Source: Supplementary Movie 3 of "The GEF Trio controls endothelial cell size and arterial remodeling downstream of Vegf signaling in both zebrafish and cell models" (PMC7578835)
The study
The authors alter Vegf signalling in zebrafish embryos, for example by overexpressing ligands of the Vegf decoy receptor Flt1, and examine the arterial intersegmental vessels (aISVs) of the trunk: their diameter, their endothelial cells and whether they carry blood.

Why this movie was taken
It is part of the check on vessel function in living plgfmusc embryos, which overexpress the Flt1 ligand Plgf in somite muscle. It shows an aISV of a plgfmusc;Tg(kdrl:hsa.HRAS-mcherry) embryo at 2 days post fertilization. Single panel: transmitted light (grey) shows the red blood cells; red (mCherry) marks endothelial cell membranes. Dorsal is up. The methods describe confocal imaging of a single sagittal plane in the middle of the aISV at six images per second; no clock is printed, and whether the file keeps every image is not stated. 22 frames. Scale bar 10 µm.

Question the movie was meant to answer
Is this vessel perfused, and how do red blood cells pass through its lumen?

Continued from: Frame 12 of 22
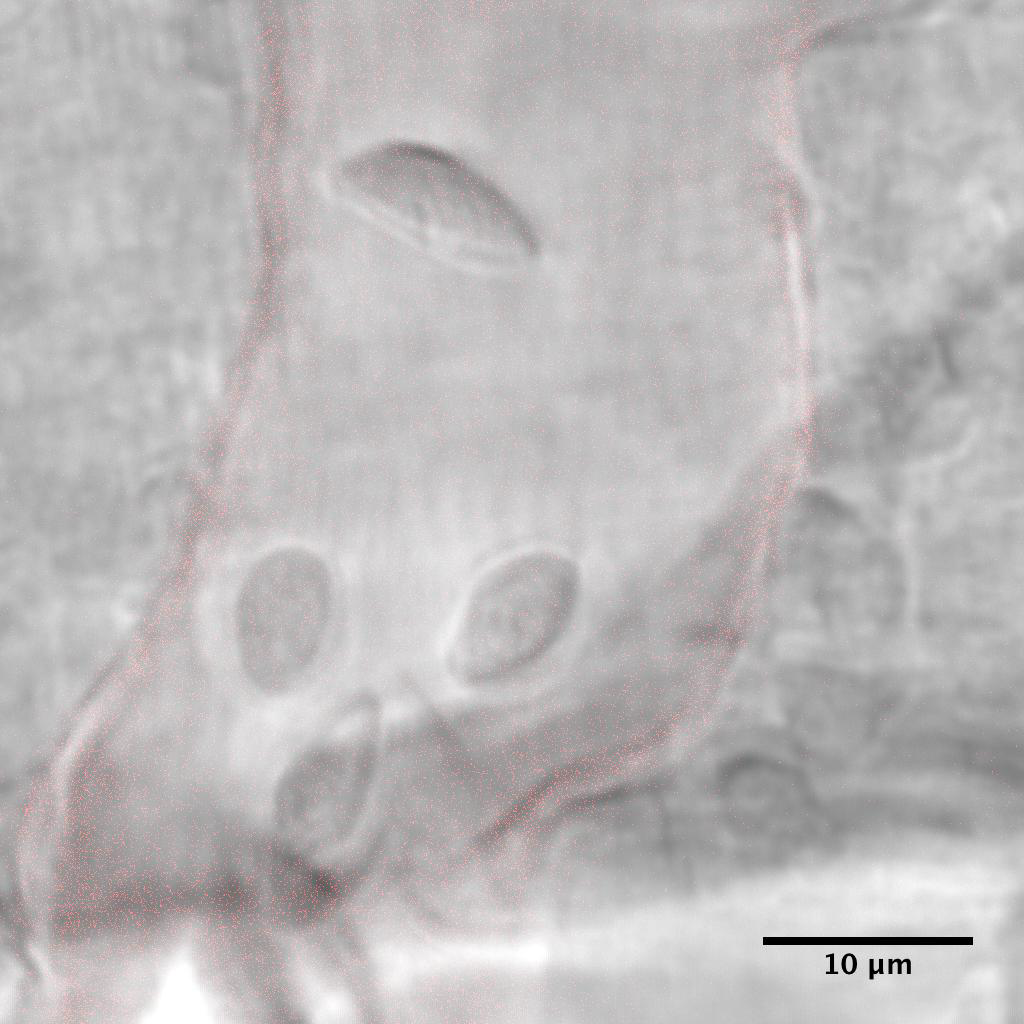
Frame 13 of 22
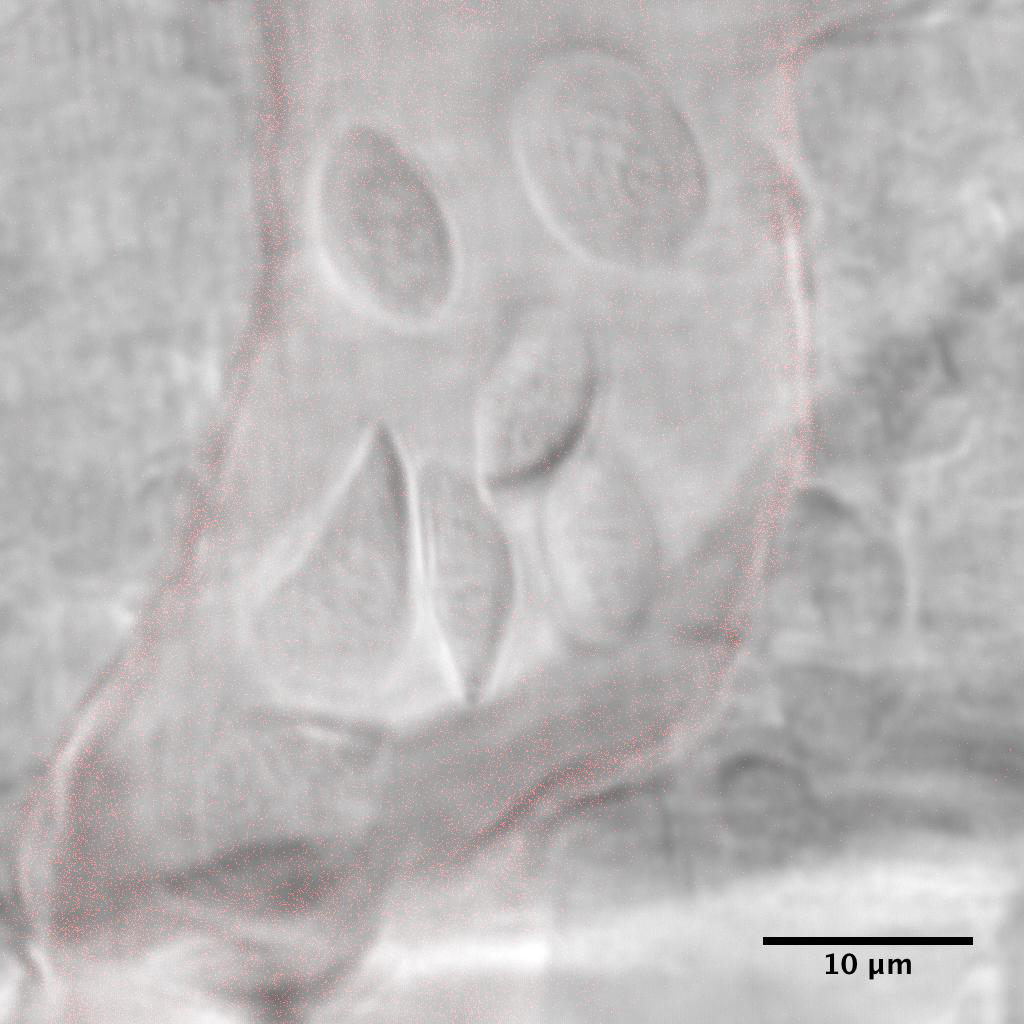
A dense cluster of red cells has now entered from the bend, the fullest the lumen has been: at least six cells are in view, three of them nearly abreast in mid-lumen, with more behind. The vessel takes this load without its endothelial walls visibly moving.

The two compact ovals seen side by side above the bend are probably the pair now in the dorsal half. If so, they rose about 19-22 µm together, or 115-135 µm/s if every image was kept, fitting acceleration in a heartbeat-driven surge. They now look longer, as faster motion during the scan would make them, but one is also nearly twice as wide. Dorsal motion alone does not explain that, so the flattened cell has probably turned its face toward us, and cell length is a weak guide to speed.

Behind them, a teardrop-shaped cell and a spindle face each other along straight edges. Crowding between cells, or motion during the scan, could shape them; plasma still separates both from the walls.

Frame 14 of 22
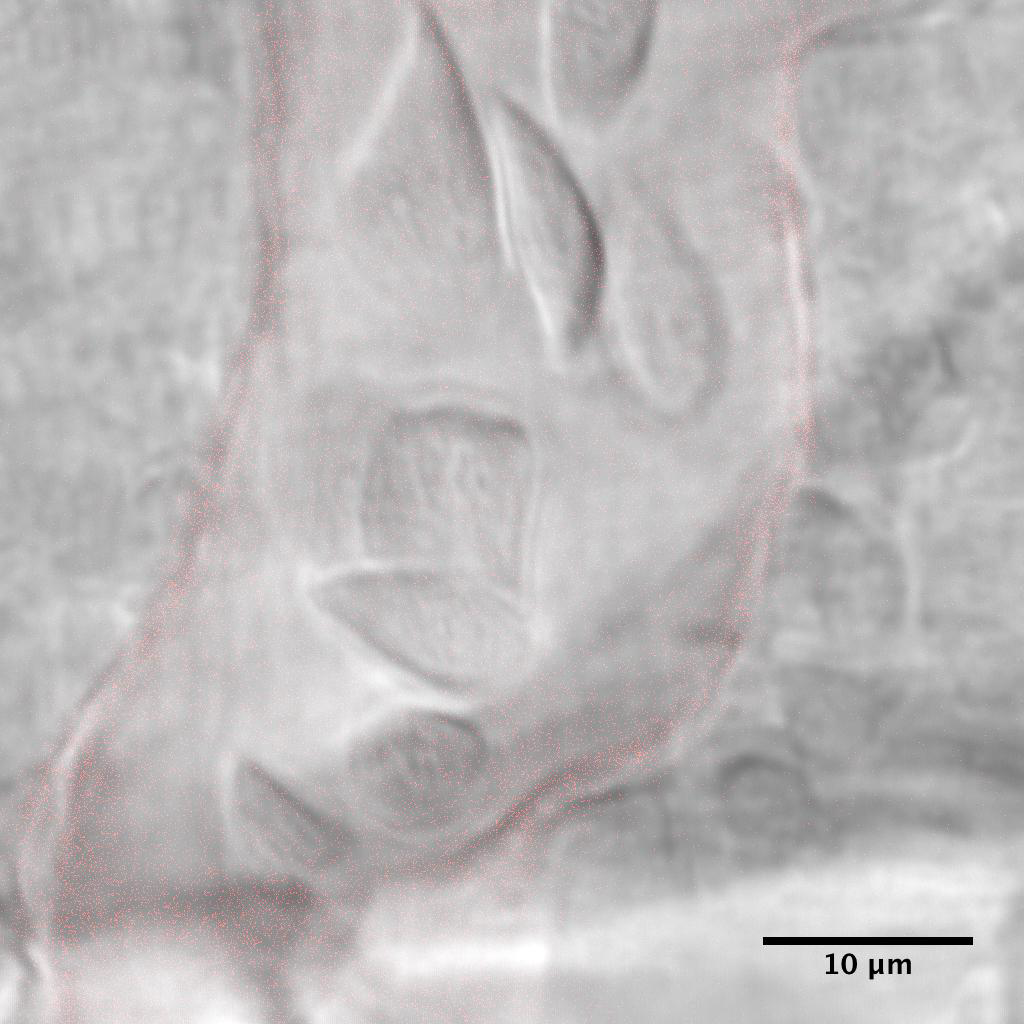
The crowded cluster has been carried dorsally as a group, the clearest evidence yet of forward flow. The teardrop, the spindle beside it, the small cell ahead and the pale oval keep their arrangement. The first three rose about 17-20 µm and the oval only about 12 µm, or roughly 100-120 and 70 µm/s if every image was kept. The oval is faint, probably out of plane and nearer a wall, where plasma should move more slowly. Wall drag, which I had discounted, may thus matter after all, though one lagging cell is weak evidence.

The teardrop and spindle keep their shapes and facing straight edges. Cell contact or a stable tilt would explain this, but similar scan distortion at similar speed could too.

Behind them, four cells trail from the bend, the leading one squarish against a pointed neighbour. They are nearly in line, yet the leading two have wide plasma on both sides, so the unchanged endothelial walls are not forcing a queue.

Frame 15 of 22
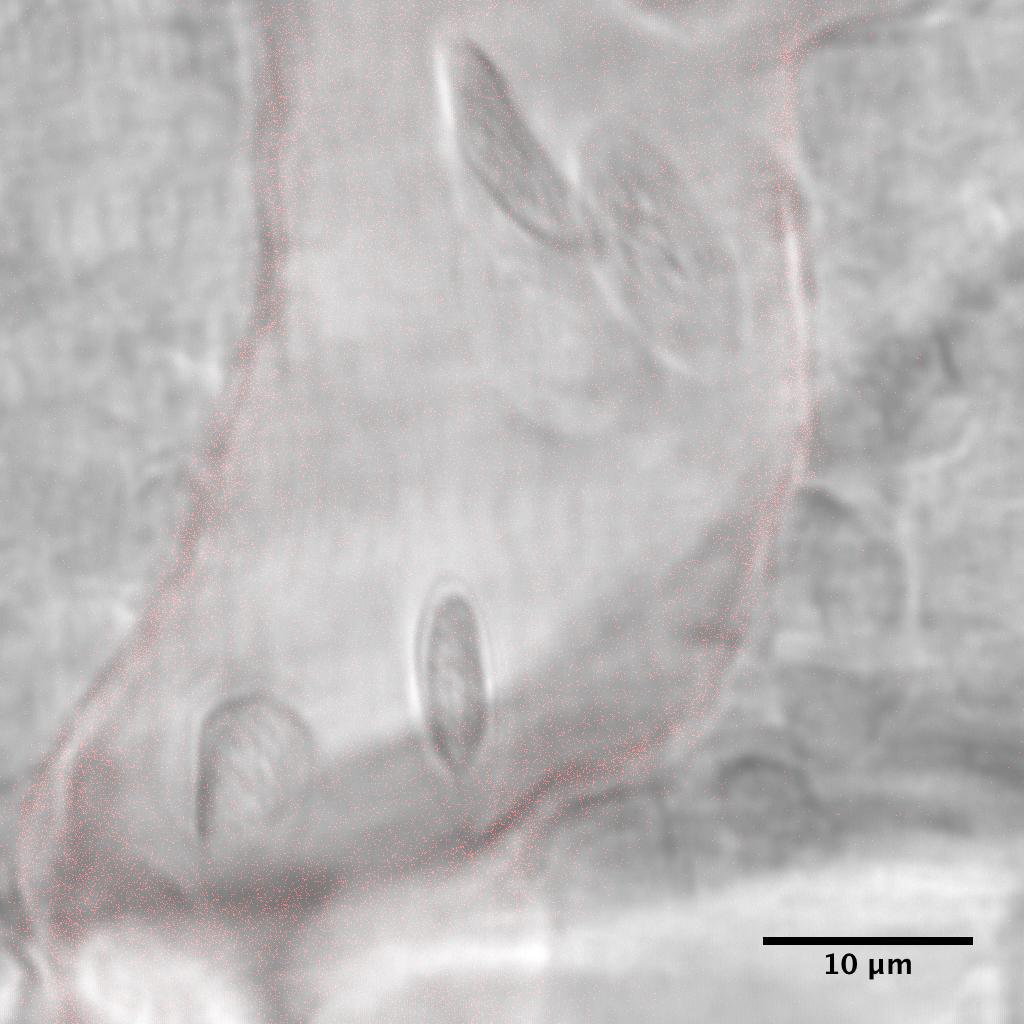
The front of the dense cluster has been flushed out dorsally, and the vessel now carries fewer red cells in more plasma. The teardrop and spindle have gone, and a rounded edge leaving dorsally could be the pale oval after a rise of about 18 µm, roughly 110 µm/s if every image was kept. That would exceed its previous step, so its lag, and the wall drag I inferred from it, may not have been lasting. A slender cell and a broad faint one lie in the dorsal half, with a third, very pale cell just behind, probably out of plane. They could be the squarish cell, its pointed neighbour and the round one that followed, after rises of about 17-20 µm. They would have had to turn and drift sideways, so the match stays tentative.

Two cells sit apart at the bend. One is a compact spindle about 8 by 3 µm, amid plasma, as expected of a flattened red cell seen edge-on with little scan distortion. This supports motion stretching as the cause of the longest earlier profiles, and perhaps slower flow here. The endothelial walls remain unchanged, so the thinning reflects uneven cell supply rather than narrowing.

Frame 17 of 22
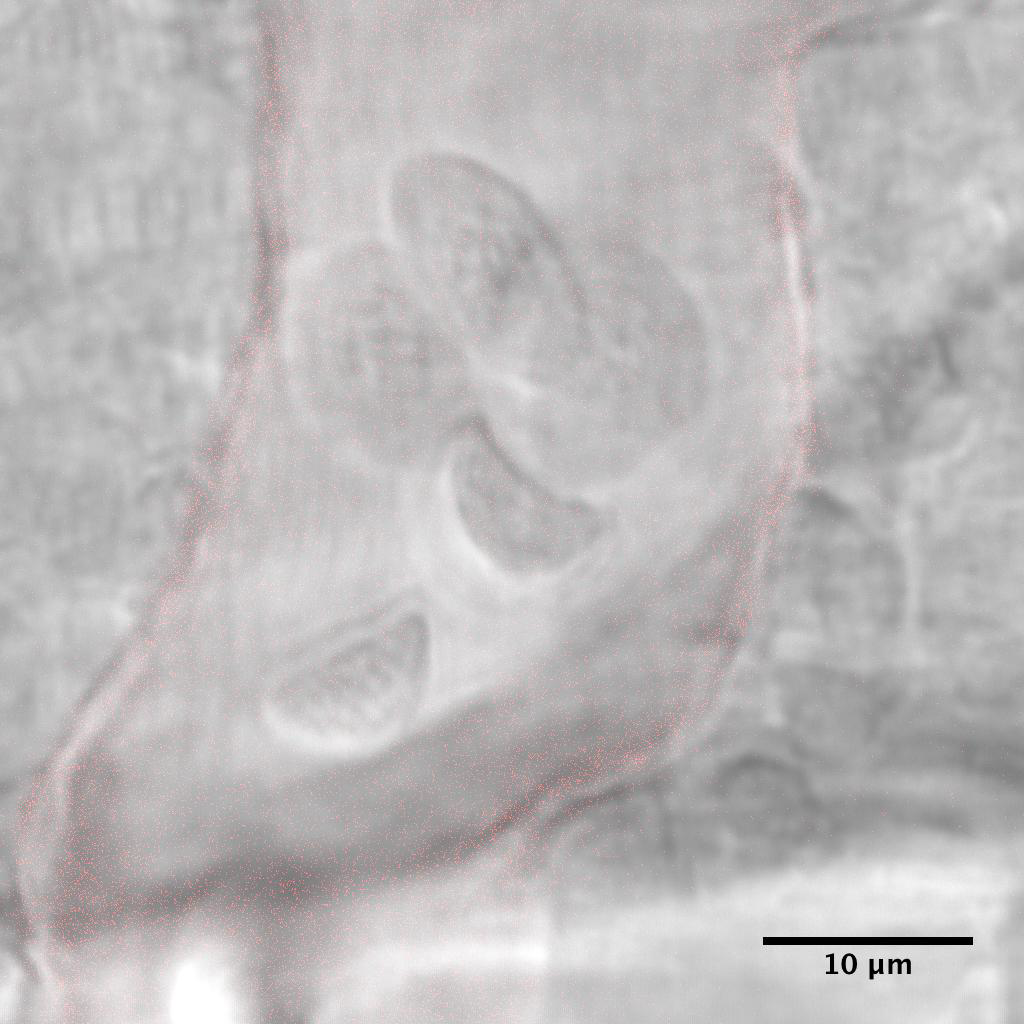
The vessel goes on filling in pulses: it nearly clears, then another compact cluster of red cells is carried in from the bend. The bend's spindle and domed cell probably reappear near the dorsal edge, still side by side, after rising about 27-30 µm, or 160-180 µm/s if every image was kept. The domed cell would then look much larger, so this match is less secure. The cluster behind them advanced only about 13-19 µm, roughly 80-115 µm/s. Fast then slower flow fits a surge and its decline within a heartbeat, though a few sampled steps cannot prove it. The spindle's compact shape, which I read as perhaps slower flow, says little about its next step.

The cluster is recognisable by a crescent-shaped cell tucked beneath two broad ones. The crescent keeps its hollow facing its rounded neighbour, so cell contact or overlap probably shapes it, since plasma separates it from the endothelium. Three cells now span about 20 µm of the roughly 25 µm lumen, overlapping in depth. The outermost passes within about 1 µm of one wall, yet they still advance without jamming. Another cell follows, and the endothelial walls are unchanged.

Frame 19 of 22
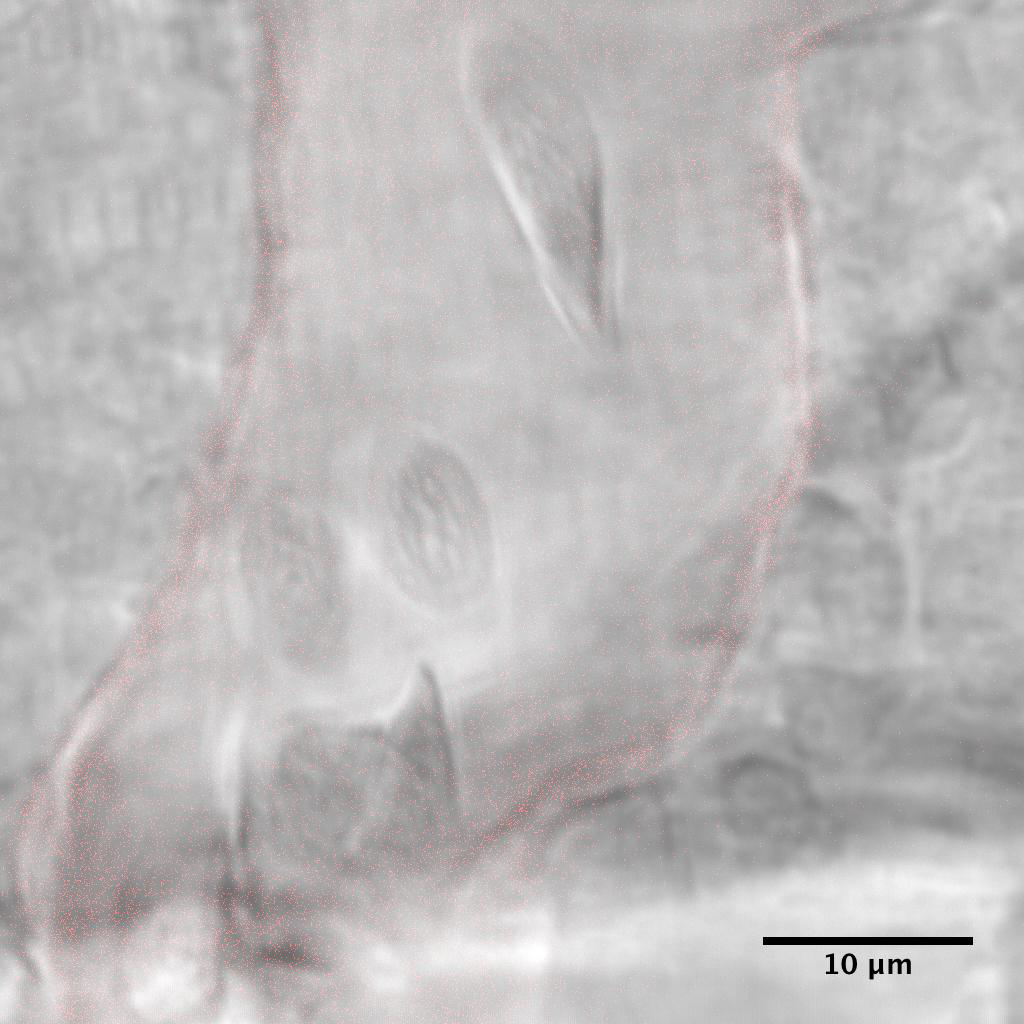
The vessel is still conducting red cells dorsally and has been resupplied from the aortic side. The cluster first rose together by about 16 µm, almost the same as its previous step (roughly 95 µm/s if every image was kept). Flow therefore held nearly steady over two steps, so any decline after the surge I proposed was not continuous. The crescent kept its hollow facing dorsally while well clear of the endothelium, supporting cell contact or a stable tilt as the cause of its shape.

One image later the cluster has gone and three cells occupy the lumen, two of them ovals abreast, while an angular, overlapping group enters at the bend. The pointed dorsal cell, about 15 by 6 µm, could be the compact cell last seen just above the bend, after rising about 20 µm, or the pale cell ahead of it, after only 10 µm. I cannot tell whether flow sped up or slowed. Plasma surrounds its taper and the endothelial walls are unchanged, so motion during the scan or tilt explains it better than squeezing.

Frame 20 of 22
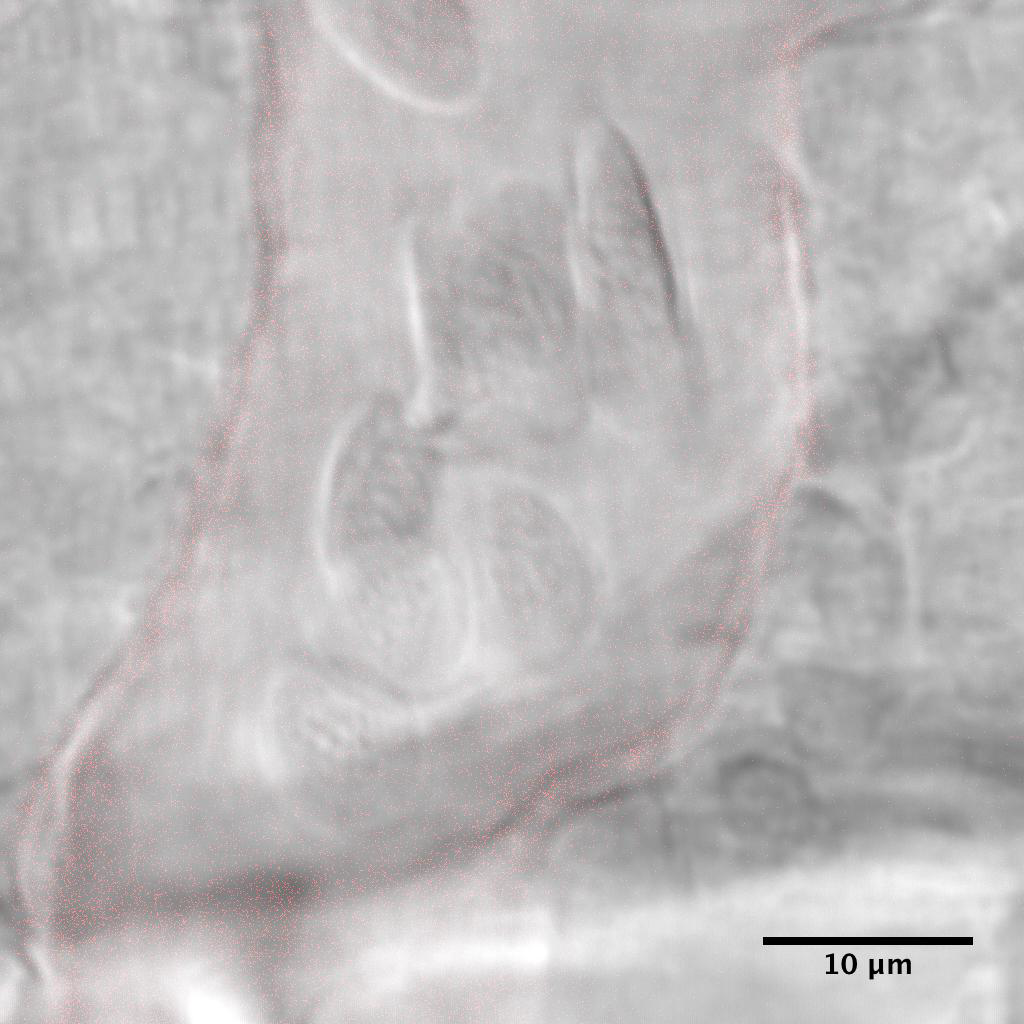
The vessel has received another dense cluster of red cells, probably in a new heartbeat-driven surge. The angular broad cell and its pointed neighbour, last seen entering at the bend, most likely reappear side by side in the dorsal half, still with a straight edge on one and a tapered profile on the other. That is a rise of about 23-26 µm, or 140-155 µm/s if every image was kept, and it would also place one of the former ovals at the dorsal exit. If the ovals are the pair instead, they rose only about 13-14 µm, but the exiting cell is then harder to explain.

At least four more cells overlap behind them and the bend is now nearly clear, so supply again came as a cluster. The leading pair spans only about half of the lumen and plasma lies on both sides, while the endothelial walls are unchanged. The crowding thus reflects how cells arrive, and their contacts or overlap in depth, rather than compression by the vessel.

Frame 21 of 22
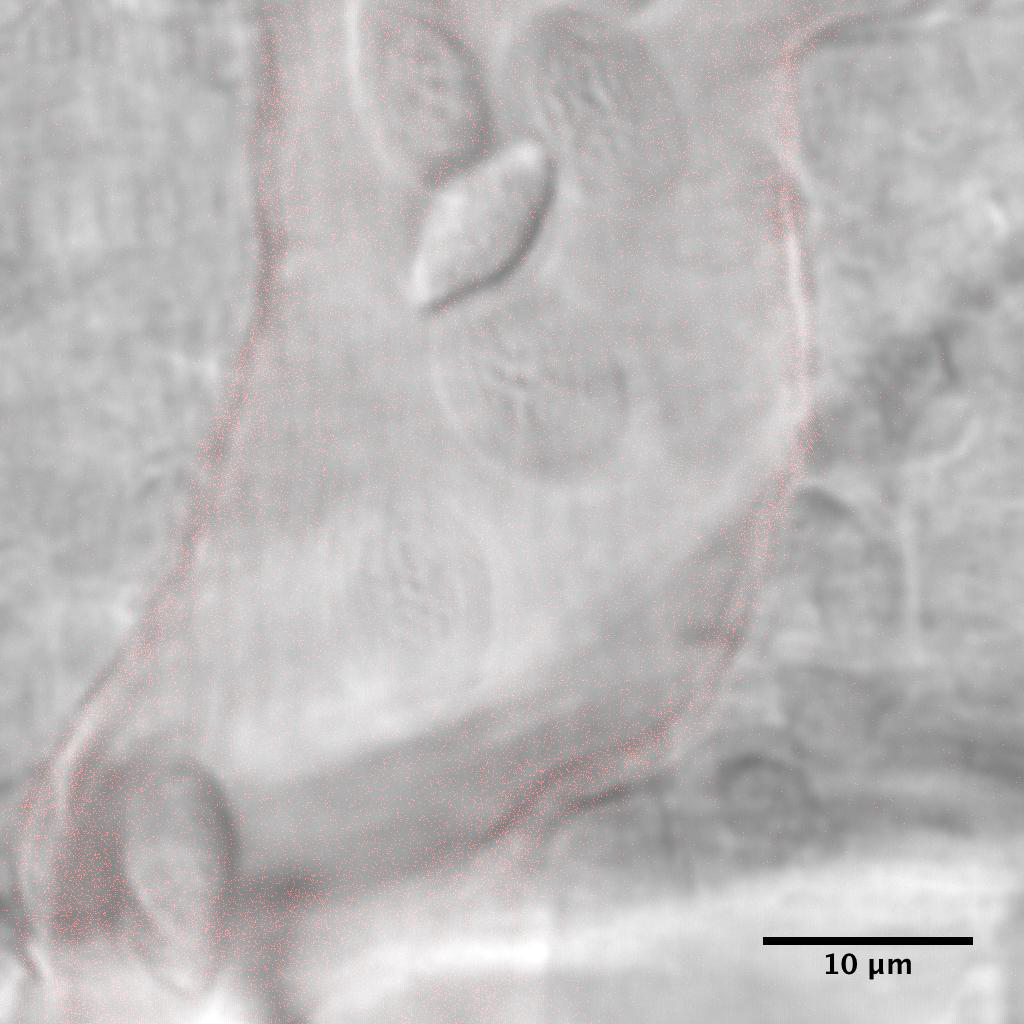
The vessel is still driving red cells dorsally, and the dense cluster has largely passed, leaving more plasma in mid-lumen and one newly arrived cell at the bend. The two ovals that trailed the leading pair most likely reappear side by side at the dorsal edge, having risen about 19-23 µm, or 115-135 µm/s if every image was kept. The leading pair would then have left, as a rise of that size requires. A slower rise of the leading pair itself cannot be excluded, but would leave the ovals harder to place.

A sharply focused, lens-shaped cell about 10 by 4.5 µm lies oblique to the flow behind them, probably a flattened red cell caught nearly edge-on. Its tilt, beside broad faces of other cells, suggests that cells are free to turn here. Two faint, broad cells behind it are probably out of plane, supporting a lumen also deep enough for cells to pass at different levels. The endothelial walls are unchanged.

